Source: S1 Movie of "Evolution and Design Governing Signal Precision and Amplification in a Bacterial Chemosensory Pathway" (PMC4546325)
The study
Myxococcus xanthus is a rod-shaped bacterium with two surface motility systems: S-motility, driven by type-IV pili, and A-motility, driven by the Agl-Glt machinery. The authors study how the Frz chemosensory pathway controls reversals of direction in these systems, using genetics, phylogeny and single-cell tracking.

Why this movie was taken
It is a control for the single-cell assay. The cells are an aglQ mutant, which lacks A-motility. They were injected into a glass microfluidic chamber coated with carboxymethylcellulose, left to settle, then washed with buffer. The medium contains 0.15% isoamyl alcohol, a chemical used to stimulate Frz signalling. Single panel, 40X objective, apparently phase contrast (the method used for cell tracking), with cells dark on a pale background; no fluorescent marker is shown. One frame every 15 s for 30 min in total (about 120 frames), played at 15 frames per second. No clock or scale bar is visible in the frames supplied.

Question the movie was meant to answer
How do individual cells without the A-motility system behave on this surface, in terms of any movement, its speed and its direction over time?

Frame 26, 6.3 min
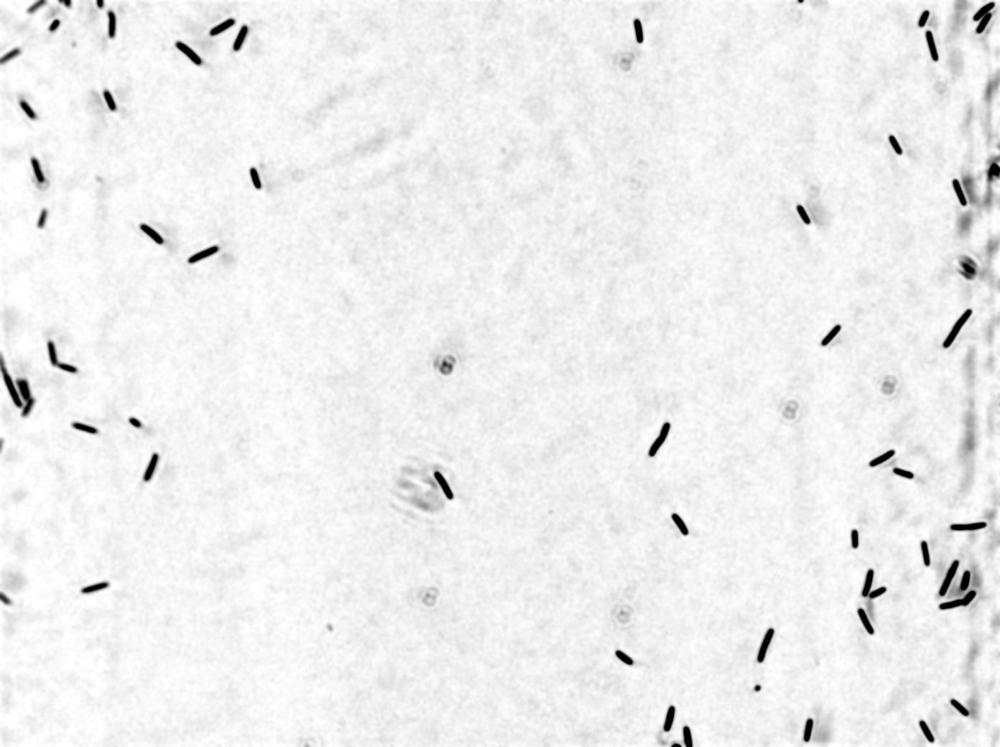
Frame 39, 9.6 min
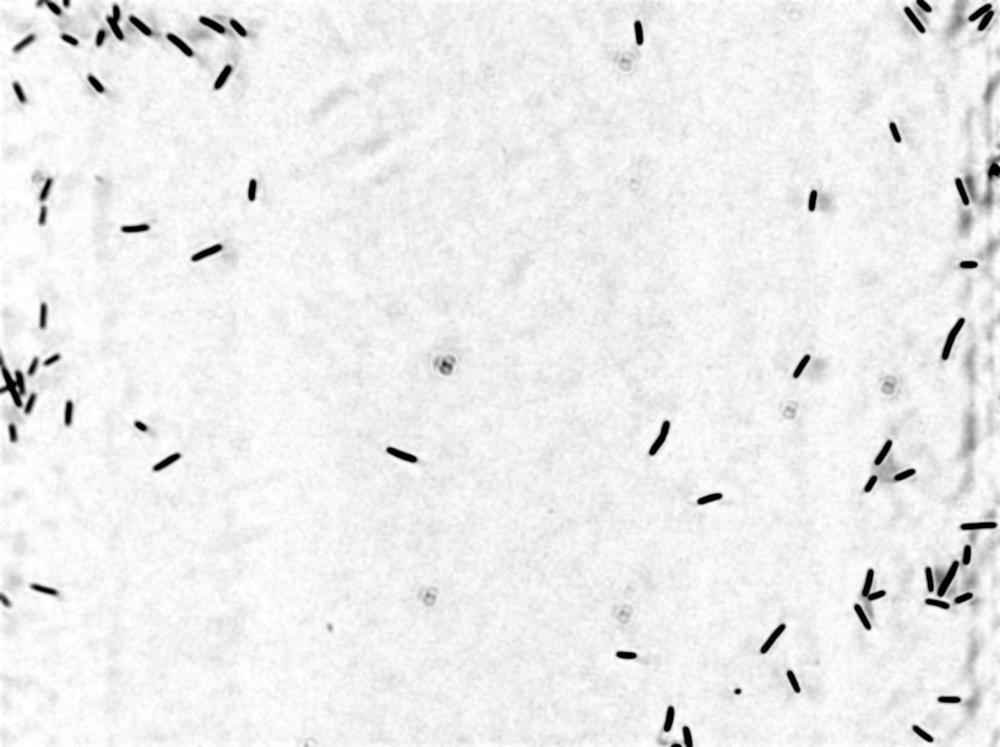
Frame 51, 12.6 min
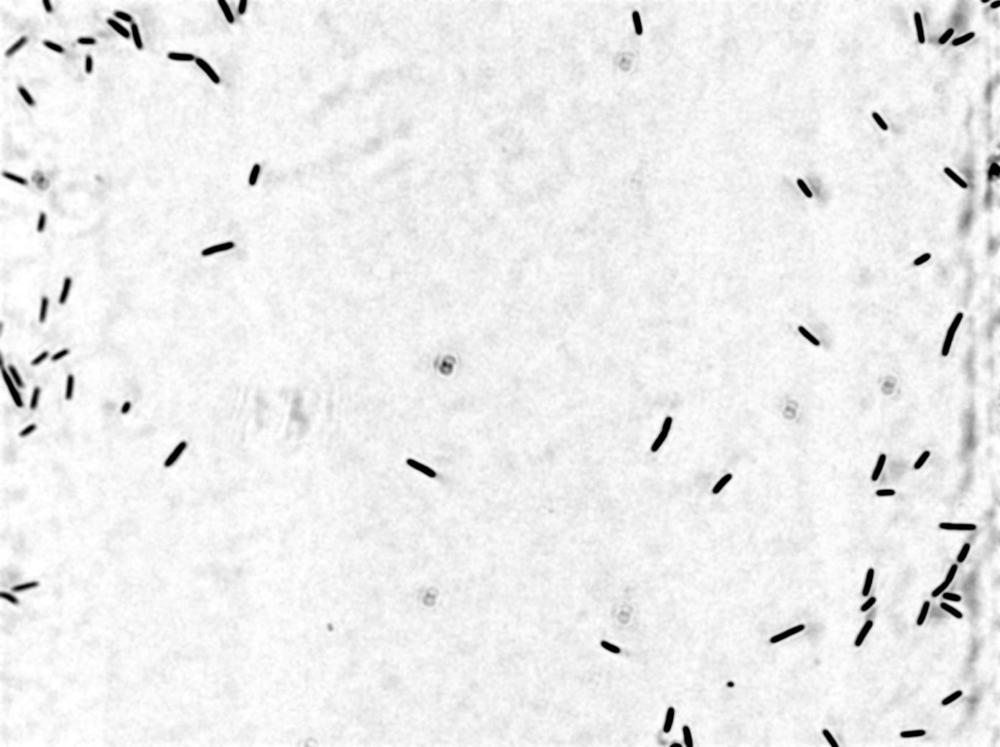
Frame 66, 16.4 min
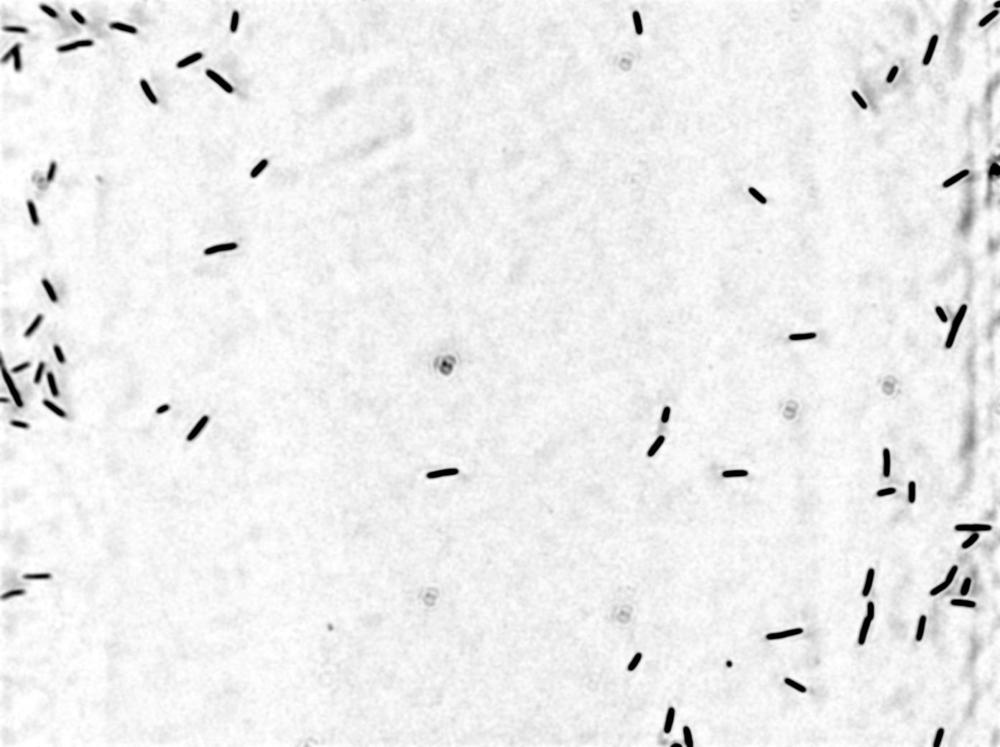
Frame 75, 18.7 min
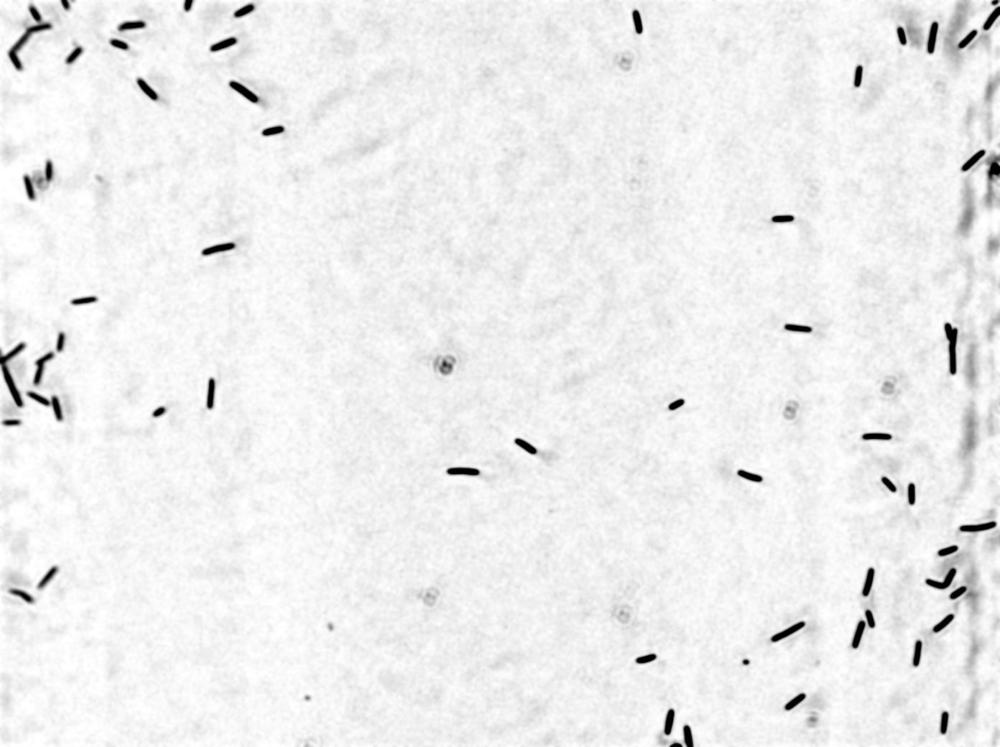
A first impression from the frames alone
A small particle wanders near one long cell for over 20 min, often without visible contact. The notes treat the early 'dragged' particle and the late 'reeled-in' particle as separate events. In the contact sheets they look like one particle. It lies off the lower end of the long rod at about 5.8 min, drifts about one rod length away from the right wall by about 11 min, then moves in steps back toward the wall and toward the top, by roughly two rod lengths or more in total. Other surface specks stay fixed, so stage drift is not the cause. From 17.1 to 17.9 min the rod and particle shift the same way by similar amounts with a clear gap between them. At other steps only one of them moves. A slack, invisible tether (pilus, matrix or slime thread) that transmits force only when taut would behave this way. A loosely stuck particle nudged by the shifting fluid is the main alternative.

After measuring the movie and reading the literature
Tiny particle hops near, not with, one cell
In one movie, one speck smaller than a bacterium came loose from the end of a cell and then hopped across the surface for about 25 minutes; its hops did not follow that cell closely and were only partly in line with the moving fluid, so what moved it remains unknown.

The observation holds, for one particle in one movie. A round object narrower than a cell is found in 97 of 99 frames from 22 to 120; a passing cell hides it in the other two. It also has an earlier history: it lies beside the long rod in frames 14-16, rides on its lower tip in 17-21, and is left behind at 22. It may have been on the tip from the start, but the width profiles do not settle that.

Afterwards it hops and rests. Of 95 steps, 45% are below 0.7 px and 34% exceed 2 px, in 15 bouts. A fixed speck jitters by 0.19 px, so this is not stage drift.

Does the rod pull it by a leash? The evidence leans against this but does not close the case. Step vectors correlate at 0.15 (p=0.11). Of 31 big particle steps, 16 came while the pole was quiet, and 4 of 14 bouts went away from the rod. In the last four frames the gap rose from 43 to 74 px, past the earlier 65 px maximum, while the particle moved about 3 px; but only the last frame exceeds that maximum and the movie then ends. On the other side, in 2 of 3 cases when the pole moved off at a gap of 55 px or more, the particle moved within a step. At gaps of 35 px or more, 7 of 9 bouts point toward the near pole, yet they point equally well along the particle's own drift.

Does the fluid push it? Partly at most. Out-of-focus debris surges up to about 280 px per frame along the vertical axis. The particle's big steps go mostly the same way as mean flow (26 of 32), but flow and step are not significantly correlated over 31 steps, 7 of 19 strong surges left it still, and its widest excursions run across the flow. Flow above the surface is only a proxy.

That leaves debris slipping under pulls from several cells' pili, fluid, or a self-propelled fragment; the movie cannot separate them. The other movies gave no clean repeat (0 of 2). The paper uses this movie for cell speed and reversals, and no figure opened shows a particle. The nearest published result is cells jerking toward chitosan granules within pilus range (PMC3016331); there the cell moves, here the particle does. Settling it needs beads, labelled pili and a pilus-less strain.

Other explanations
1. Passive slipping under fluid flow alone, about 25%. For: 26 of 32 big steps along mean flow; big steps in 9 of 19 strong-flow versus 2 of 12 weak-flow frames. Against: no significant timing or size correlation (p=0.15, 0.26); large excursions across the flow axis; still in 7 of 19 strong surges. Flow was sampled in 31 steps only, away from the particle and above the surface, so near-surface or sideways flow is not excluded.

2. Self-driven minicell or pole fragment with its own pili, about 20%. For: it was at a pole; stop-go hops; partial persistence (mean cos between successive big steps 0.39); one other short body (about 13 px long) moved and turned with no rod centre within 60 px in 60 of 102 steps. Against: that body is twice as long, may be an ordinary short cell, and its track has gaps; nothing shows that the particle is cellular.

3. Slack tether to the long rod alone, about 10%. For: shared shift in frames 70-72; gap maximum 65 px in frames 22-117, below all 76 circular-shift surrogates (minimum 76), though these also destroy the shared slow drift; of 3 times the pole moved away at gap >=55 px, the particle moved in the same or next step in 2. Against: 16 particle-only steps; 4 of 14 bouts away from the rod; at the end the gap grew to 74 px with no following. That last point is one frame above the old maximum just before the movie ends, so a longer leash is not excluded.

4. Stage drift, identity swap or compression artefact, <3%. Other: remainder.

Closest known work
PMC3016331 (passages opened) is nearest: EPS-less M. xanthus cells within about a pilus length of chitosan granules jerked toward them, attributed to pilus retraction, and not toward cellulose granules. Same: pilus-range motion between cell and particle in single-cell conditions. Different: there the cell moves to the granule; here the small particle moves and no pilus link is shown. PMC4731782 (passages opened): single cells tether by pilus tips and stand up in methylcellulose; cells only. PMC13584747 (passages opened): pilus retraction motors; no free particle in the passages. Abstract openings only: PMC3721248 (membrane tubes and slime material), PMC7993993 (division-site placement), PMC12203475 (swimming E. coli minicells). Left as new: one unexplained hopping particle.

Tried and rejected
Lagged correlation with rod pole and centre: no significant peak. Mean motion of all rods (0.03, equal to null) and of rods within 200 px (0.09). Gap limit: real against shifted surrogates but confounded by shared drift, and exceeded in the last frame (74 px). Pull toward the pole at long gaps: 7 of 9 bouts, but no better than the particle's own drift bias. Flow: directional bias only. Width profile for a tip nub in frames 1-13: inconclusive, so my first, firmer statement is withdrawn. Two further claims narrowed from the first version: the interpretation is now 'cannot tell' rather than 'not supported', and the final gap no longer counts as refuting a tether. The S3 dot at frame 1 is gone by frame 3. The first linking script failed, redone in a check.

